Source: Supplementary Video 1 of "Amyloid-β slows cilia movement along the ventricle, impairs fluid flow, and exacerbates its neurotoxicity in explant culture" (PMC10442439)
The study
The authors culture small pieces of brain ventricle wall from 4 to 10-day-old Wistar rats. The pieces carry ependymal cells with motile cilia, usually along one side, and neurons and glia migrate out of them. They measure ciliary beating at different times of day and test the effects of amyloid-β peptides and fluid flow.

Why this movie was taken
It illustrates the high-speed imaging used to measure ciliary beating frequency, which was estimated from brightness changes in a 10 × 10 µm area covering several tens of cilia. It is a single greyscale view by differential interference contrast microscopy, with no fluorescent marker; imaging was done at 35 °C. No treatment is stated for this movie, so it is probably an untreated culture, but this is unsure. Images were taken at 240 per second; image width 50 µm. The stated total length is 300 ms, but the file's 100 frames at that rate would be about 415 ms, so the exact timing is unsure. No clock or label is seen in the first and last frames.

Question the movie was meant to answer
How do the cilia on the explant wall move, how fast, and how does the motion compare between neighbouring cilia?

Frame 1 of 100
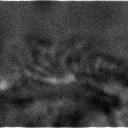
The ependymal cells of this rat ventricle wall meet the culture medium along the uneven border running across the middle of the field, and their apical tufts of motile cilia project into the fluid above it. Refractive-index gradients make the unlabelled contrast: the mottled tissue lies below, a bright rim marks part of the cell surface, and faint, curved light and dark streaks reach roughly 10-15 µm into the medium, a plausible length for ependymal cilia. Single axonemes cannot be separated here, so each streak is probably several overlapping cilia.

In motile cilia generally, axonemal dynein burns ATP to slide neighbouring doublet microtubules, and structural restraints turn sliding into bending. An effective stroke and a recovery stroke alternate, and aligned basal bodies give the tuft a common direction, so that together the cilia push cerebrospinal fluid along the wall. Neighbours can be coupled through the fluid they move.

At 240 images per second, the recording should sample each beat several times, testing how fast cilia cycle and whether neighbours keep phase. The streaks now lean and curve differently along the wall, which would fit cilia at different beat phases, but fixed differences in orientation or focal depth could look the same. One frame cannot show whether they are beating.

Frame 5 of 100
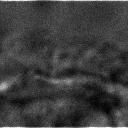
The cilia are moving: within about 17 ms (if the 240-per-second rate holds), the streaks in the fluid have rearranged while the tissue beneath has kept its pattern. Axonemal bending explains this better than explant drift, which would carry both together, and the fixed differences in orientation or depth I raised earlier cannot account for it alone.

Over the central cells, the raised end of the bright rim persists at first, then spreads and flattens as a dark band appears just above it. The rim I assigned to the cell surface therefore probably includes ciliary shafts lying close to it. Farther out, an upright streak and an oblique one now stand where the pattern was different. Most of this comes in the last single step and in every ciliary group at once, about half as large again as the steps before it. Shafts may be dropping quickly, but images could be missing there, so that speed is not safe to read.

No pattern has clearly returned, so a full cycle is not yet shown. In fresh slices from young rats, ependymal cilia beat at about 28 Hz at 30 °C and 36 Hz at 37 °C (PMC3555703), so this interval is plausibly part of one beat.

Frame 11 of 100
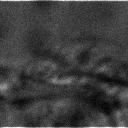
Neighbouring ciliary groups are now at visibly different points in their movement. Over the central cells, the upright streak is gone within about 8 ms. A dark feature beside it then shifts several micrometres outward and to one side over the next 10-15 ms, joining an oblique band in the fluid. This fits shafts bending up and away from the surface, although focus changes or different cilia taking over the contrast could mimic it. Meanwhile, a dark band becomes more continuous close to the cells to one side, as if cilia there were lying lower, while a patch between the two regions stays nearly in place.

Such phase differences could reflect metachronal coupling through the fluid or independent beating; no steady travelling wave is evident. The central rim stays put while its flanks change, so its core is probably the apical cell surface, with shafts altering its edges. No pattern clearly recurs over these 25 ms, so the beat period remains unresolved.

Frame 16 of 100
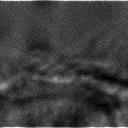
Cilia along the sloping flank are probably now lying low over the cell surface while still moving away from the central cells. The dark patch standing between the two regions fades within about 8 ms. Over the next 10-15 ms the dark band along this flank thickens, and a thin light streak forms nearly parallel to the wall, about 6-7 µm above it. This would fit axonemes bending over at the end of one stroke or sweeping low during recovery, where a cilium close to the surface drags back less fluid; shafts leaving focus could also contribute.

The central cilia do not share this low posture. The dark band that lay just above their rim has broken up, and small light patches stand there instead, drifting toward the sloping flank. Their low phase therefore came earlier than the flank's.

On the opposite flank, the oblique band loses its connection toward the cells, but its outer part persists. That group differs again, which suggests a phase offset along the wall. No travelling wave or complete cycle is clear yet.

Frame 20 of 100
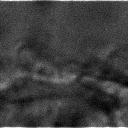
The cilia over the sloping flank are probably lifting off the cell surface again after their low phase. The streak lying parallel to the wall breaks up within about 4-8 ms, and the dark band beneath it then loosens and spreads outward. Over the last 4-8 ms, an oblique light streak emerges roughly 10-13 µm from the wall. This order fits axonemes unbending from a folded posture and extending into the fluid, though other cilia entering focus could add to it. Because the dark band loosens while the cell edge below keeps its outline, the band largely reflects ciliary shafts rather than fixed tissue.

The central cilia change direction meanwhile. The fine contrast just above their rim, which had been drifting toward the sloping flank, turns back toward the opposite flank about midway through, while the sloping-flank contrast still moves outward. Dynein sliding switching to the other side of the axoneme would explain such a turn. On the opposite flank, shafts already move outward and away from the centre. The groups thus seem to pass the same turning point at different times, but this is still less than a full cycle.

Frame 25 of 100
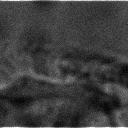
The cilia that had lifted on one flank are now probably sweeping sideways along the wall while extended. Their oblique light streak travels about 7 µm away from the central cells in roughly 20 ms, staying about 11 µm above the sloping surface and shortening into a patch near the field edge. The dark band beneath moves the same way, and another forms behind it, nearly parallel to the wall. Held high, shafts would push more fluid than when folded low, so this could be the effective stroke I proposed earlier. A phase pattern passing between overlapping cilia could also look like this.

Over the central cells, a light patch rises a few micrometres off the rim. On the opposite flank, a thin slanting streak briefly lengthens and then disappears, and the cell border sharpens into a continuous line, probably because overlying shafts have moved clear. That supports the rim being the apical surface. Neighbours remain out of step, and no full cycle is established.

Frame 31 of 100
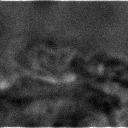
The shafts over the central cells are probably still swinging toward the opposite flank near their bases while their outer parts lag behind. In the first few micrometres above the rim, the contrast moves outward and away from the sloping flank. Some 12 µm up, the dark patch over the opposite flank moves the other way, about 5-6 µm toward the central cells in 25 ms, and an oblique light streak beside it creeps about 2 µm in that direction. A bend travelling from base to tip would give this split, because the tip still finishes one sweep after the base has turned; overlapping cilia at two depths could also look so.

In the last 4-8 ms that light streak fades, and one with the opposite slant appears several micrometres nearer the sloping flank. This looks like replacement by other shafts rather than one set tipping over.

The sloping flank also ends its outward movement: the band above it lifts, thins and breaks up, and a compact light patch there starts to drift back toward the centre. The apical rim loses its continuity again, probably because cilia cross it. No posture has yet returned well enough to set a beat period.

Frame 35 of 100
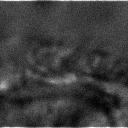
The cilia over the central cells now swing toward the opposite flank along their whole visible length, as the outer parts that had lagged turn back too. The dark patch just above the central rim travels about 3-4 µm toward the opposite flank in some 17 ms. The light streak edging it bends, fades and re-forms on the same side. The shafts nearer the cells were already going this way, so this is probably the end of one long swing, with the bend reaching the tips last. These shafts do not clearly fold low on the way, so which stroke is effective remains open.

Over the sloping flank, a light patch rises about 3 µm and drifts slightly toward the central cells, the outer dark band fades, and dark shafts settle near the surface. Cilia there are probably returning from their outward sweep. The central rim's two bright segments join as overlying shafts shift.

The whole scene now resembles the opening one, about 135 ms ago, with both groups back in similar postures. That is a first hint of a beat near 7 Hz at the stated rate, although images may be missing early on.

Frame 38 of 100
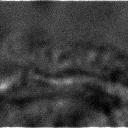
The cilia over the central cells probably drop from an upright posture to one lying low along the apical surface. The dark patch and its upright light streak persist for about 4 ms. Within the next 4 ms the streak shortens, a dark band spreads just above the rim, and the rim's raised end flattens; the band then sharpens. A shallow light streak now lies some 5 µm above the cells. This fits axonemal bending folding the shafts over, with focus changes possibly contributing. The low phase I missed last time may therefore simply follow the back-swing.

Over the sloping flank, dark shafts near the surface move steadily about 6 µm away from the central cells in some 12 ms, so neighbouring groups still move differently.

Both groups now match their pattern of about 140 ms ago, when the centre flattened in the same abrupt way, and no match came in between. A whole beat in about 140 ms, near 7 Hz at the stated rate, is the simplest reading. That is slow for rat ependymal cilia, which reach about 28-36 Hz in fresh slices (PMC3555703), and could reflect the culture, the cells or the uncertain timing.

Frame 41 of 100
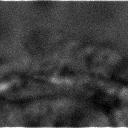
The low posture over the central cells is brief. The dark band along their surface breaks up within 4-8 ms, and a compact dark patch then gathers just above the rim as the rim's end rises again. These shafts are probably unfolding and beginning to move toward the sloping flank, although other cilia entering focus could contribute. The rim's extension toward the sloping flank fades with the band, so that part was probably light from shafts rather than cell surface.

Over the sloping flank, cilia are probably starting to move away from the central cells. An oblique light streak shifts outward by several micrometres in about 12 ms, dark shafts near the surface rise and tilt outward, and a new dark streak stands behind. On the opposite flank a dark band settles some 3 µm closer to the cells, as if folding down.

The outward streak seen about 70 ms ago looked similar, but the flank as a whole did not: that streak came at the end of an outward movement, and this one comes at its start. The full pattern instead matches the one about 140 ms ago, which again favours one beat near 7 Hz.

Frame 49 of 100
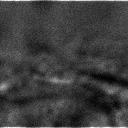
The cilia over the sloping flank probably sink toward the wall while still moving outward. The upright dark shafts there give way within about 12-17 ms to a dark band along the wall, which thickens over the next 12 ms and persists, with a diffuse light streak some 5 µm above it. The contrast keeps travelling away from the central cells meanwhile. Axonemes bent low at the end of one stroke, or in recovery, would fit, though more shafts entering focus could also darken the band.

The cilia over the central cells rise at the same time. Their compact dark patch holds for about 4 ms, then stretches obliquely, spreads roughly 5 µm out into the fluid and fades. The apical rim beneath is still only a short bright segment, so other shafts probably cover its ends. This supports the unfolding I proposed and shows neighbouring groups in different postures.

The flank's low band closely matches the one about 140 ms ago, the same gap as the central flattening. The band darkened less about 70 ms ago and in a different pattern, probably as shafts crossed the same place on their way back, so one beat near 7 Hz explains both groups.

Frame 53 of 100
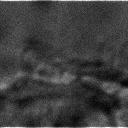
The cilia over the sloping flank are probably leaving their low phase, starting with those nearest the central cells. Their dark band lies along the wall for about 4 ms, then its central-facing end lifts and widens. By the last 4 ms it has split into a raised layer roughly 5 µm up and a fainter one near the surface. Shafts unfolding in sequence would fit, though overlapping cilia at different depths could too. Meanwhile a faint dark streak farther out moves some 7 µm away from the central cells in about 12 ms, leaning outward as it fades, so the outward movement has not ended.

On the opposite flank, shafts already move outward and away from the centre, and the apical border becomes continuous. Over the central cells, shafts again blur and thicken the rim, and their drift toward the sloping flank comes to a stop.

The same lifting happened about 140 ms ago and in no other interval, so it belongs to one slow beat near 7 Hz. The groups turn back in order, the opposite flank first and the centre next, while the sloping flank still moves outward. That order suggests a phase gradient along the wall.

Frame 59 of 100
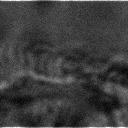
The cilia over the sloping flank complete their rise and carry their outward sweep on at full height. Their layered dark band breaks up in about 8 ms. An oblique light streak with a dark shaft bundle beneath it then stands roughly 10 µm above the wall, and over the last 8 ms both move some 3 µm away from the central cells. Outward contrast movement began about 80 ms ago and continued through the low phase, so the earlier and later streaks belong to one long outward movement.

The central cilia probably straighten too, but move the other way: the dark patch on their surface dissolves, faint streaks appear roughly perpendicular to the wall and shift toward the opposite flank, and the apical rim narrows to a smooth line. Both groups are raised, yet one has already turned and the other has not.

Both groups closely match their joint posture about 145 ms ago and not the streak about 75 ms ago. This keeps the flank near 7 Hz, the same as the centre, and makes the offset between them repeatable. The timing itself is unsure.

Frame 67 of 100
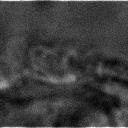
The cilia over the sloping flank end their outward sweep and begin to return toward the central cells. Their oblique light streak lasts about 4 ms more, then breaks up within 8 ms. A dark band first slants high above the wall, and over the last 8-12 ms another thickens along the surface. The compact light patch above it drifts 1-2 µm back toward the centre. Shafts passing from one stroke into the other would fit, though overlapping depths could contribute.

Over the central cells, the shafts nearest the surface keep swinging toward the opposite flank. About 10 µm up, an oblique light streak creeps by 1-2 µm and is then replaced by another of opposite slant several micrometres nearer the sloping flank. Bases and tips are thus at different points in the beat, as when a bend runs up the axoneme, although separate overlapping cilia are possible. The rim's raised end reappears while its other end blurs, probably under crossing shafts.

The same sequence occurred about 150 ms ago: the centre turned back first, and the flank followed some 25-30 ms later. That favours a steady phase offset over unrelated beating.

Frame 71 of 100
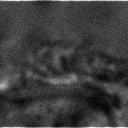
The cilia over the central cells are probably swinging toward the opposite flank along their whole visible length. Their light streak and the dark patch beside it move about 3 µm that way over some 17 ms. The contrast weakens midway, then returns as a more upright pair, so a different set of overlapping shafts could have taken over. The shafts nearer the cells were already moving in this direction, so the outer parts are probably only catching up as the bend reaches the tips. The shafts stay raised rather than folding low at once.

Over the sloping flank, the compact light patch dissolves in 8-12 ms, the outer dark band thins, and dark shafts rise slightly off the surface as they near the end of their return. A thin border joins the central rim to that flank, probably apical membrane uncovered as shafts lift, although low shafts could also produce it.

The scene closely matches the one about 150 ms ago, as did each earlier stage in turn. One return per 150 ms, near 7 Hz, is enough to explain it; no faster repeat of the whole posture has appeared between the matches.

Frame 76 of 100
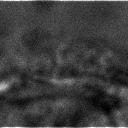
The cilia over the central cells fold down abruptly after their back-swing. Their raised posture holds for about 4 ms; within the next 4 ms the upright light streak shortens, the dark patch flattens into a band along the cells, and the rim's raised end drops. The band then stays low for some 12 ms, changing only in length. Rapid collapse followed by a pause fits axonemes bending into a low phase. The faint upright streak now returning above it may be other cilia extending.

Over the sloping flank, dark shafts shift about 4-5 µm away from the central cells as the centre collapses, then slow, while an oblique light streak forms roughly 9-10 µm up. Cilia there are probably starting their next outward movement.

This is the third such central flattening, about 135 and then 150 ms after the last; the first gap may be short because images could be missing. The sequence is therefore repeatable, and a single beat of about 7 Hz is now the best reading for this group.

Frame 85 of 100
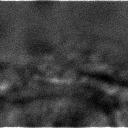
The cilia over the sloping flank probably sink onto the cells while those over the centre rise. At the flank, an oblique light streak breaks up and drops toward the wall within about 12 ms. A dark band then forms along the surface, thickens over the next 12 ms and persists, with a light streak about 5 µm above it. The contrast keeps moving outward as the shafts go down, so this is part of the outward movement that has just started.

Over the central cells, the low band shortens into a compact patch in about 12 ms, stretches obliquely out into the fluid and fades, leaving only light streaks above the rim. Unfolding shafts fit this, though other cilia entering focus could contribute. A rounded dark patch between the groups, some 8-10 µm up, stays almost in place for about 20-25 ms before fading. Shafts pointing along the line of view, or overlapping there, could produce it.

The paired posture closely matches one about 150 ms ago, so the phase offset persists. The flank's band darkened only weakly about 70 ms ago and the pattern was different, so flank and centre both fit about 7 Hz.

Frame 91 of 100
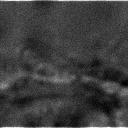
The cilia over the sloping flank are probably unfolding from their low phase, again starting nearest the central cells. Their dark band stays along the wall for about 8 ms while the light streak above it flattens and fades. The band's central-facing end then lifts and widens, and within another 12 ms the band loosens and breaks up, leaving a dark patch some 7 µm above the surface and darker shafts low at the far end. A spread of phase along the wall would fit, though shafts at different depths could look the same.

Over the opposite flank, the outer dark patch drifts about 3 µm outward and away from the centre, and the apical border clears into a continuous line. Short light streaks gather just above the central rim as shafts there reach the end of their movement toward the sloping flank.

Both changes closely repeat the sequence about 155 ms ago, slightly longer than the earlier gap of about 145 ms between repeats. This fits one beat near 6.5 Hz, or about 9 Hz if the stated 300 ms total is correct.

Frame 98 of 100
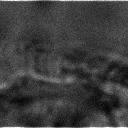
The cilia over the sloping flank have probably unfolded and are continuing their outward sweep at full height. Their dark band loosens over about 17 ms, starting nearest the central cells, where it splits into a raised layer and a lower one with a light gap between. In the last 4-8 ms an oblique light streak stands some 10-11 µm above the wall, with an arched dark bundle beneath, and edges outward by about 1-2 µm.

The central cilia probably straighten too, now swinging back toward the opposite flank. The short streaks crowding their surface give way to faint upright ones, and the apical rim narrows to a smooth line as shafts clear it, though a focus change could contribute.

Both groups closely repeat their joint posture of about 160 ms ago, with no similar posture midway. The gap between repeats was nearer 145 ms a cycle earlier, so the beat seems about a tenth slower, in both groups together. The shared change could be a real slowing or uneven image timing. The centre again turned before the flank, so their offset recurs.

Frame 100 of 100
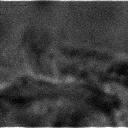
The cilia over the sloping flank are probably carrying on their outward sweep as the recording ends. In about 8 ms their light streak shifts roughly 3 µm away from the central cells and fades, while the arched dark bundle beneath moves the same way and opens into a dark patch. Extended axonemes tilting together would fit. A raised dark layer, about 10 µm above the wall, becomes more continuous behind them, perhaps from neighbouring shafts still rising.

Over the central cells, a faint upright streak lengthens from the rim and tips slightly toward the opposite flank, so these shafts probably remain extended and move opposite to the flank.

Overall, all groups share one rhythm of about 6-7 Hz (about 9 Hz if the total is 300 ms). The opposite flank turns first, the centre next and the sloping flank last in each cycle, which fits part of a metachronal wave running toward the sloping flank. Overlap leaves single cilia and the true effective stroke unresolved.

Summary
Motile cilia on these ependymal cells beat throughout the roughly 415 ms (at 240 images per second), while the deeper tissue kept its place. In motile cilia generally, dynein slides axonemal microtubules and structural restraints turn sliding into bending; ependymal cilia thereby move cerebrospinal fluid along the wall.

The recording holds nearly three beats. In each one, cilia of every group moved once toward the sloping flank and once back. Sloping-flank cilia moved away from the centre, lay low on the way (near 65, 205 and 360 ms), rose, completed the outward sweep at full height (near 100, 245 and 410 ms), then returned. Central cilia swung back toward the opposite flank, collapsed onto the cells within about 4 ms (near 150 and 300 ms), then rose again. The apical border became a smooth line whenever overlying shafts apparently cleared it (about 100, 245 and 410 ms).

The interval between matching postures lengthened from about 144 to 163 ms in all groups together, which could be real slowing or uneven image timing. Images may be missing between frames 4 and 5. Overlapping shafts and focus changes make individual strokes inferences.

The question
Largely answered. The whole pattern recurs about every 35-36 images and never at half that interval, so the beat is about 6-7 Hz for flank and centre alike (about 9 Hz if the total is 300 ms). Frames 24, 59 and 98 show the same posture, as do 5, 38 and 74. This is slow beside 28 Hz at 30 °C and 36 Hz at 37 °C in fresh rat brain slices (PMC3555703); the movie does not show why.

Neighbours share the rhythm but not the phase. Cilia on the opposite flank turn first, central ones next and sloping-flank ones last, adding up to about half a beat across some 40 µm, in each of the three cycles. This fits part of a metachronal wave about 65-70 µm long running toward the sloping flank at roughly 0.4-0.5 mm per second. Individual cilia, flow and the effective stroke are not resolved.

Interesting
First, a 10 × 10 µm brightness average can dip twice per beat, probably because shafts cross the same place going out and coming back. Averages over some spots of this wall peak near 14 Hz and over others near 7 Hz, although the motion repeats at 7 Hz everywhere. A frequency read from brightness could therefore be doubled in places. Confidence is high for this movie. Comparing brightness spectra with motion tracking across many explants would show how often it matters.

Second, the phase gradient along the wall recurs in every cycle. Hydrodynamic interaction between neighbours and cytoskeletal links inside cells are both proposed causes of metachronal waves (PMC9680496). Confidence is moderate for the gradient, low for its cause, with one wall and three beats. Phase maps in more viscous medium could test fluid coupling, and tracked beads would show whether the wave runs with or against the effective stroke.

Third, over the central cells, movement close to the surface turns about 20-30 ms before movement 6 µm farther out, as expected if bends travel from base to tip. Overlapping cilia at different depths could also give this. Confidence is moderate to low. Tracing sparsely labelled cilia would decide.

